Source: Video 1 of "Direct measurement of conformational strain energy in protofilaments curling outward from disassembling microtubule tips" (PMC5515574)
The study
The authors use a feedback-controlled laser trap to measure force and movement that single microtubules can exert on attached microbeads in vitro, without motor enzymes. Microtubules are grown from purified recombinant yeast tubulin, with a His tag on the beta-tubulin tail.

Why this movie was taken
It is an example of the basic assay. A 900 nm polystyrene bead is tethered, through an anti-His antibody, to the side of one microtubule whose minus end is anchored to the coverslip; the plus end is free. The trap pulls on the bead with about 1 pN, and the stage is moved under feedback to hold that load. At 0 s a second laser cuts the distal plus end to trigger disassembly. The caption does not say whether the tubulin is wild-type or mutant. Single view, label-free video-enhanced DIC (grey); microtubules are very faint. Red dashes mark the approximate trap centre. A second bead is also in view; the paper does not identify it. Printed clock from -4.420 to 5.780 s; scale bar 4 µm.

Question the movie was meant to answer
What happens to the tethered bead and the microtubule after the cut, and when?

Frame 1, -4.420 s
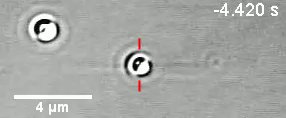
The microtubule here is a hollow tube of αβ-tubulin dimers joined end to end into protofilaments, with one end anchored to the coverslip and a free, dynamic plus end. GTP-tubulin added at the plus end forms a stabilising cap. Behind it, hydrolysis leaves GDP-tubulin, which tends to curve but is held straight by its lattice neighbours, storing strain. From other work, when the cap is lost, protofilaments curl outward and peel off, releasing that strain. In mitosis, this energy can help kinetochores move chromosomes.

The bead, tethered through an antibody to the β-tubulin tail, is there to feel those curling protofilaments. With no motor present, any brief push against the 1 pN load should come from tubulin itself. Laser cutting will remove the stabilised tip.

At -4.420 s, the cut is still more than four seconds away and the lattice is presumably intact and capped. The bead sits between the trap marks, consistent with a held tether; a 1 pN offset would probably be too small to see. Faint linear contrast beside the bead probably belongs to the microtubule, but neither its tip nor its polarity can be read here. The second bead's attachment is unknown; if stuck to the coverslip, it would report stage movement.

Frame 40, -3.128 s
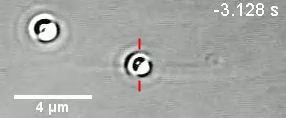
The microtubule holds the bead steadily against the load, with no visible sign of disassembly. Over these 1.3 s the bead stays between the trap marks and keeps its distance from the second bead, so neither tether slippage nor lattice loss beneath it is apparent. The antibody bond to the β-tubulin tail and the minus-end anchor are probably both bearing the roughly 1 pN pull.

The plus end may still be adding GTP-tubulin, but growth at rates typical of purified tubulin would add only tens of nanometres at most in this time. That would be lost in this faint contrast, and it would not move a bead fixed to the side of the lattice. The line beside the bead fades and returns between frames, which probably reflects weak contrast and thermal bending rather than a change in length.

The second bead's stillness fits attachment to the coverslip, though it does not prove it. This quiet period is the baseline for judging the response to the cut.

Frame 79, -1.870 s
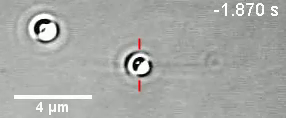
The microtubule still holds the bead under load with no visible disassembly: the bead stays between the trap marks and at a constant distance from the second bead. Faint linear contrast appears intermittently on both sides of the bead, reaching a few micrometres. If this is one filament, the tether sits partway along the wall, with intact lattice between it and the free tip. Protofilaments there should still be held straight by their lateral bonds, so their stored strain cannot yet do work on the bead. After the cut, peeling would have to travel down the remaining lattice before curls could reach the tether, so some delay is expected.

Neither the plus end nor the anchored end can be identified from this contrast. A weak ring-shaped object near the line on one side also keeps its place; it could be a small or out-of-focus particle, and nothing shows that it belongs to the microtubule.

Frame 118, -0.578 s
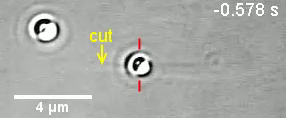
The microtubule is still holding the bead under load, and its polarity can now be inferred. The cut marker points about 2 µm from the bead's centre, on the side nearer the second bead. Since the cut targets the distal plus end, the free tip should lie on that side. The filament on the other side, toward the small ring-shaped object, probably leads to the anchored minus end. This settles the direction left open earlier, though the anchor itself is still not visible.

The marker appears by -0.986 s, before the clock's zero, so it may show only where the laser is aimed. Faint filament contrast still extends past the target at -0.816 s; its weakening by -0.578 s is within the usual flicker and is not evidence of severing. The bead has not moved.

If the lattice is cut there, roughly 2 µm of GDP-tubulin would have to peel away before curling protofilaments reached the tether. The delay would therefore reflect how fast the lattice disassembles.

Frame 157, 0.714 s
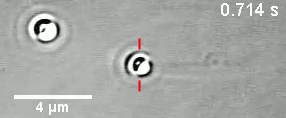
The microtubule has now been severed on its plus-end side, while its tether and anchor still hold the bead against the load. The marker is gone at 0 s, and within about 0.1 s the filament between the bead and its distal end vanishes and does not return, whereas the minus-end-side filament keeps its contrast. That is more than the flicker seen before: the distal piece has probably drifted off, taking the GTP-tubulin cap with it.

The filament disappears right up to the bead's halo, faster than peeling could remove it. Either the lattice was broken nearer the bead than the roughly 2 µm marked, or the remaining stump tilted out of focus, so the retreating tip cannot be followed here. Wild-type yeast microtubules shrink at about 1.6 µm/s (PMC4728127), so exposed GDP-tubulin protofilaments could have peeled back about 1.1 µm by 0.714 s and may be close to the tether.

The bead holds its place to within a few nanometres until about 0.68 s. At 0.714 s it shifts about 10 nm toward the minus end, against the trap's pull, perhaps the first touch of curling protofilaments.

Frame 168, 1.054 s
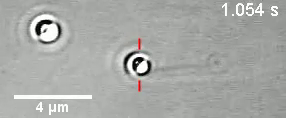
The curling protofilaments have probably just pushed the bead against the load, and the bead has then let go. From 0.714 to 0.748 s the bead moves 10 to 20 nm toward the minus end, against the trap. From 0.748 s the second bead and ring-shaped object together shift about 25 nm the other way, as expected if feedback moves the stage to relieve the extra load. Relative to the coverslip, the bead is carried roughly 20 to 35 nm minus-endward and stays there until 0.918 s, about 0.2 s. In related assays, curls reaching the point where the bead presses on the wall rock it about its tether, giving pulses of 100 to 400 ms before it detaches (PMC9799970). Against 1 pN, this push is worth about 30 pN·nm.

At 0.952 s the bead jumps back plus-endward, settling by 0.986 s about 45 nm beyond its original position, probably its return to the trap centre as the load vanishes. Its contrast also changes, so its height or orientation has probably changed, and the minus-end-side filament now slopes as if freed. By 1.054 s the stage has reversed, leaving the bead about 0.11 µm plus-endward of its starting place on the coverslip. Push first, release second favours peeling that removed the lattice under the tether over chance bond rupture.

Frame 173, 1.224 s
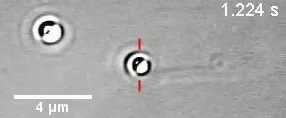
The bead now behaves as if it is no longer held by the anchored microtubule, so the release that followed the push looks like detachment rather than a brief slip. From 1.054 to 1.224 s, the second bead and the ring-shaped object keep moving together toward the minus-end side, about 0.15 µm at close to 1 µm/s, while the tethered bead stays at the trap centre. Its total plus-endward displacement relative to the coverslip is now roughly 0.26 µm.

The feedback is probably moving the anchor away to restore the lost load. An intact tether, in this kind of assay about 36 nm long (PMC9799970), should already have drawn tight and pulled the bead along, but no such pull is visible.

The filament on the minus-end side persists, so the anchored segment has not fully disassembled. Its plus-end tip is still lost in the bead's halo, so its peeling cannot be watched directly yet. The preceding minus-endward push suggests that protofilaments had reached the bead and that the lattice was lost under the tether, although the antibody bond could have broken during the push.

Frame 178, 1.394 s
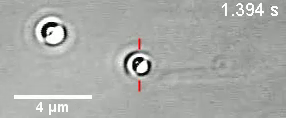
The bead still shows no sign of being held, and the freed end of the anchored microtubule now comes into view, shortening. From 1.224 to 1.394 s the second bead and the ring-shaped object move together about 0.15 µm toward the minus-end side, while the bead stays at the trap centre. Its separation from its starting place on the coverslip is now just over 0.4 µm, well beyond the slack of a short antibody tether.

The filament's tip clears the bead's halo at about 1.3 s, leaving a gap between bead and lattice, so the bead cannot still be sliding along it. From then the tip also begins to draw nearer the ring-shaped object, which is fixed to the coverslip, so stage motion alone does not explain the gap. GDP-tubulin protofilaments are therefore probably still peeling from the remnant. The distance followed is too short, and the halo too close, for a rate. A tip this near the bead so soon after release fits peeling having passed the tether.

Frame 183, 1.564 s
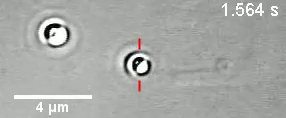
The anchored microtubule is shortening, with GDP-tubulin protofilaments still peeling from its freed plus end. Between 1.394 and 1.564 s, the second bead and ring-shaped object travel together about 0.15 µm toward the minus-end side, while the filament's tip withdraws about 0.4 µm. The difference is roughly 0.25 µm of lost lattice, or about 1.5 µm/s. Over so short a time that is approximate, but it matches wild-type yeast microtubules, which shrink at about 1.6 µm/s, and is far from a known mutant that shrinks at about 0.02 µm/s (PMC4728127).

Running the tip backward at this speed puts it within about 0.3 µm of the bead's original position at 0.952 s, when the bead let go. Together with the push just before release, this supports disassembly having removed the lattice beneath the tether, rather than the antibody bond breaking on intact wall. Rupture just before the tip arrived is not excluded.

The bead stays at the trap centre, now about 0.55 µm from its starting place on the coverslip, consistent with a complete loss of attachment.

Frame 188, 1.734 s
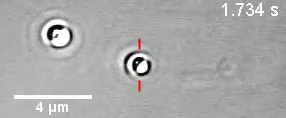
The microtubule remnant keeps disassembling toward its anchored minus end, as its uncapped GDP-tubulin protofilaments continue to curl and peel. From 1.564 to 1.734 s, the second bead and the ring-shaped object travel together another 0.15 µm, while the filament's tip withdraws roughly 0.4 to 0.5 µm. Subtracting the stage motion leaves about 0.3 µm of lattice loss, again about 1.5 to 2 µm/s. The end jumps between frames, so this agrees with the earlier rate without refining it.

About 2.4 to 2.5 µm of filament now lies between the tip and the ring-shaped object, down from about 3 µm when the tip first cleared the bead. The filament moves with that object, and before the cut its contrast continued beyond it, so the anchor probably lies farther toward the minus end.

The bead stays at the trap centre, now roughly 0.7 µm from its starting place on the coverslip. With no pull from the microtubule, the feedback seems to keep moving the stage in search of a load that no longer exists.

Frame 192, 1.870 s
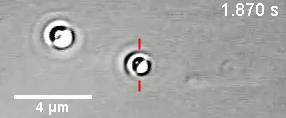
The microtubule remnant survives on its anchor and is probably still shortening, though only a little can be seen over this brief interval. From 1.734 to 1.870 s, the second bead and the ring-shaped object move together about 0.13 µm toward the minus-end side. The filament's tip moves roughly 0.2 to 0.25 µm, leaving about 0.1 µm of lattice loss. That is close to the tracking uncertainty but compatible with peeling at 1 to 1.5 µm/s; about 2.35 µm remains between the tip and the ring-shaped object.

By 1.836 s a compact spot appears at or near that end and persists at 1.870 s, while the line beside it fades and lies lower. The free tip is probably swinging or tilting out of focus, though a particle is possible; curling protofilaments are far too small to appear this way individually. Faint contrast at 1.870 s seems to continue past the ring-shaped object, which again suggests that the anchor lies farther on.

The bead stays at the trap centre, now about 0.8 µm from its starting place on the coverslip, still showing no pull from the microtubule.

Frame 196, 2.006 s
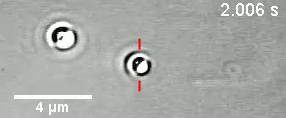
The microtubule remnant goes on shortening slowly enough to be followed, while its free end probably swings in the flow and thermal noise. From 1.870 to 2.006 s, the second bead and the ring-shaped object move about 0.13 µm toward the minus-end side, and the tip moves somewhat farther, so its distance from the ring falls from about 2.35 to about 2.2 µm. That is near the limit of tracking alone. Since 1.734 s, however, the tip has lost roughly 0.25 µm, about 1 µm/s, so GDP-tubulin protofilaments are probably still peeling, perhaps a little more slowly than at first.

The line lies nearer the level of the ring-shaped object at 1.904 and 1.938 s, then drops back by 1.972 s, when the compact spot returns at its end. A spot that comes and goes this way fits a tip tilting through focus better than a steadily attached particle.

The steady retreat keeps favouring peeling as the cause of release. The bead, still at the trap centre, remains free.

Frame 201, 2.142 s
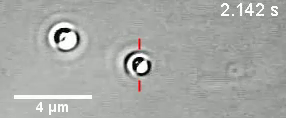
The microtubule remnant is still peeling back toward its anchor, although its contrast is now close to the noise. The distance from its apparent tip to the ring-shaped object falls from about 2.2 to about 1.9 µm between 2.006 and 2.142 s. The tip jumps between frames, but over the 0.8 s since it cleared the bead it has retreated more than 1 µm at an average of about 1.4 µm/s, close to the wild-type yeast rate. GDP-tubulin protofilaments are therefore probably still curling and breaking off, with no sustained pause.

The compact spot at the free end lasts until 2.040 s and is gone by 2.074 s. The line then fades, returns at 2.108 s, and is only a smudge at 2.142 s. Because lost lattice would not come back so quickly, this flicker fits a thin filament tilting through focus on top of its steady shortening.

The second bead and the ring-shaped object travel about 0.1 µm farther toward the minus-end side. The released bead stays at the trap centre, a little over 1 µm from its starting place on the coverslip, so it remains free.

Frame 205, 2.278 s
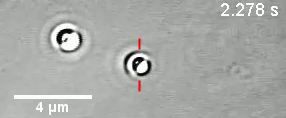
The microtubule remnant has shortened and can no longer be followed frame by frame, so its remaining length is open for now. Its faint tip is last placed at about 1.85 µm from the ring-shaped object near 2.2 s, and by 2.278 s the line toward the bead is lost in the noise. Peeling at about 1.4 µm/s would remove only about 0.2 µm of lattice in this whole interval, so disassembly alone cannot account for the loss of the line. The filament has probably tilted out of focus, as a thin tube pivoting on its anchor would. A short dark streak shows just beyond the ring-shaped object, on its minus-end side. It could be the anchored base of the same filament, but it comes and goes.

The second bead and the ring-shaped object move together another 0.12 µm or so toward the minus-end side. The tethered bead stays at the trap centre, now nearly 1.2 µm from its starting place on the coverslip, with no sign of reattachment.

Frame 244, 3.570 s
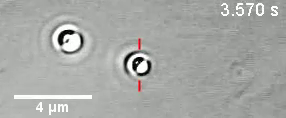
The microtubule remnant outlives the bead's release as a short piece swinging on its anchor, and its shortening appears to have stopped. Faint contrast returns near the ring-shaped object from 2.380 s, already lying below its old line, and by about 2.58 s it forms an oblique filament. It pivots about 0.6 to 0.8 µm beyond the ring, on the minus-end side, and slants away from its former direction toward the bead. Fading, tilting and then reappearing about one nearby pivot fits one filament, now free of the bead's pull, better than an unrelated one, though that is not excluded.

Its length stays near 1.5 to 1.8 µm from about 2.6 to 3.570 s, although single frames show less. Peeling at 1.4 µm/s would have consumed about 1.3 µm in that second. Fast disassembly has therefore probably ended where GDP-lattice meets a stabilised seed; GMPCPP seeds anchor microtubules in a later version of this assay (PMC9799970). Rescue of the lattice is the alternative.

The second bead and ring-shaped object stop moving by about 2.4 s, so stage feedback has probably ended or reached a limit. The released bead remains at the trap centre.

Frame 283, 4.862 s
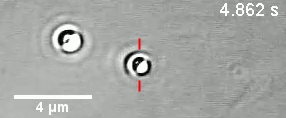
The remnant persists with no net shortening, so it is probably a stable piece of microtubule swinging on an anchor. From 3.570 to 4.862 s its oblique line becomes steeper, turning still farther from its old direction toward the bead, and then leans back. Its length stays at about 1.5 to 1.8 µm about the same point just beyond the ring-shaped object. It is hard to find in single frames such as 3.978 s, which reflects tilt and weak contrast, since tubulin addition could not restore lost length so quickly.

Peeling at about 1.4 µm/s would have removed about 1.8 µm, the whole piece, in this interval, so fast disassembly is not continuing. A GMPCPP-like stabilised seed explains both the stop and the lasting anchor; a rescued lattice would be expected to grow or catastrophe again, though over little more than a second neither need show. A surviving seed does not by itself show how the bead was freed; the earlier push and the tip's retreat bear on that.

The bead stays at the trap centre and the coverslip markers are still, so there is no sign of reattachment.

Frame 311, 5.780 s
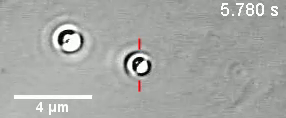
The likely microtubule remnant ends the movie still swinging on its anchor, with no net disassembly that can be resolved. Its line is lost at 4.998 s, steeper at 5.134 s, smeared at 5.304 s, and oblique again from 5.474 s, still about 1.5 to 1.8 µm long at 5.780 s. An unprotected GDP-tubulin lattice losing even 0.5 µm/s should have shortened visibly since 2.6 s, so this piece is probably a stabilised seed, or rescued. A fainter parallel streak beside it keeps an unrelated filament possible.

The bead stays at the trap centre with the coverslip markers still, so it has not reattached. Its response to the cut therefore had three steps: it held for about 0.7 s, was pushed minus-endward for about 0.2 s, and let go at 0.952 s without rebinding. That order, and a tip whose later retreat at about 1.4 µm/s traces back to the bead at release, make peeling beneath the tether the best explanation. Peeling between the cut and the bead was not followed, so bond rupture during the push is not excluded. The trap's faster position record would be needed for the pulse's true height and rise.

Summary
GTP-tubulin at a microtubule's plus end protects a GDP-tubulin lattice that stores strain. When that protection is lost, protofilaments curl outward and peel away, and in this assay they can push a bead tethered to the wall. Here the microtubule held the bead against about 1 pN from -4.420 s. Within about 0.1 s of the cut at 0 s, the filament on the plus-end side vanished and did not return. The bead still held until about 0.7 s. From 0.714 to 0.918 s it was displaced roughly 20 to 35 nm minus-endward relative to the coverslip, against the trap, with the stage shifting to relieve the load. This is probably the push of curling protofilaments. At 0.952 s the bead jumped plus-endward to the trap centre and stayed there, while the stage, probably seeking the lost load, carried the coverslip over 1 µm the other way until about 2.4 s. The freed microtubule tip cleared the bead's halo at about 1.3 s and retreated at about 1.4 µm/s until it faded near 2.2 s. A piece about 1.5 to 1.8 µm long, probably the remnant, then swung on an anchor near the ring-shaped object until 5.780 s without shortening.

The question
Mostly answered. After the cut the bead held for about 0.7 s, was pushed minus-endward for about 0.2 s, let go at 0.952 s, and was convincingly free by 1.224 to 1.394 s, without reattaching. Comparing 0.680 s with 0.782 s shows the push, which is too small for the eye but clear when positions are tracked; comparing 0.918, 0.986 and 1.564 s shows the release. The microtubule was severed at about 0 s and its anchored part kept disassembling after the bead left. Its tip traces back to within about 0.3 µm of the bead at release, so peeling beneath the tether is the likely cause. The tip was not followed between cut and bead, so bond rupture during the push is not excluded. The trap's faster record would give the pulse's true height and rise.

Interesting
1. The bead moved against the load before it let go. In related work, curls rock a bead about its tether for 100 to 400 ms before it detaches, and yeast pulses averaged about 51 nm at 2 pN (PMC9799970). The paper's second example, at 4 pN, shows a smaller push of roughly 15 nm and then release, as expected if curls act like springs. Confidence is high that the push is real, moderate in its size and cause. Repeating it over many loads would test the spring.

2. The tip retreated at 1.3 to 1.5 µm/s, close to wild-type yeast tubulin at about 1.6 µm/s and far from a slow-shrinking mutant at about 0.02 µm/s (PMC4728127). At that speed it would cover only about 1 µm before the push, yet the marker lay about 1.9 µm away. The lattice may have broken nearer the bead, or peeled faster at first. Confidence is moderate in the rate, low in the reason for the mismatch. Varying the distance from cut to bead would test it: delay should rise in proportion.

3. Disassembly seems to stop, leaving a swinging piece. A stabilised seed would explain this; a rescued lattice or another microtubule could too. Confidence is moderate. Labelling seed and dynamic lattice differently would decide.

4. The bead's contrast changes at release, here and in the second example, while the neighbouring bead's does not. It has probably rotated or changed height on losing the wall it was pressed against. Confidence is high in the change, low in its cause. Three-dimensional tracking of beads with an orientation mark would separate the two.

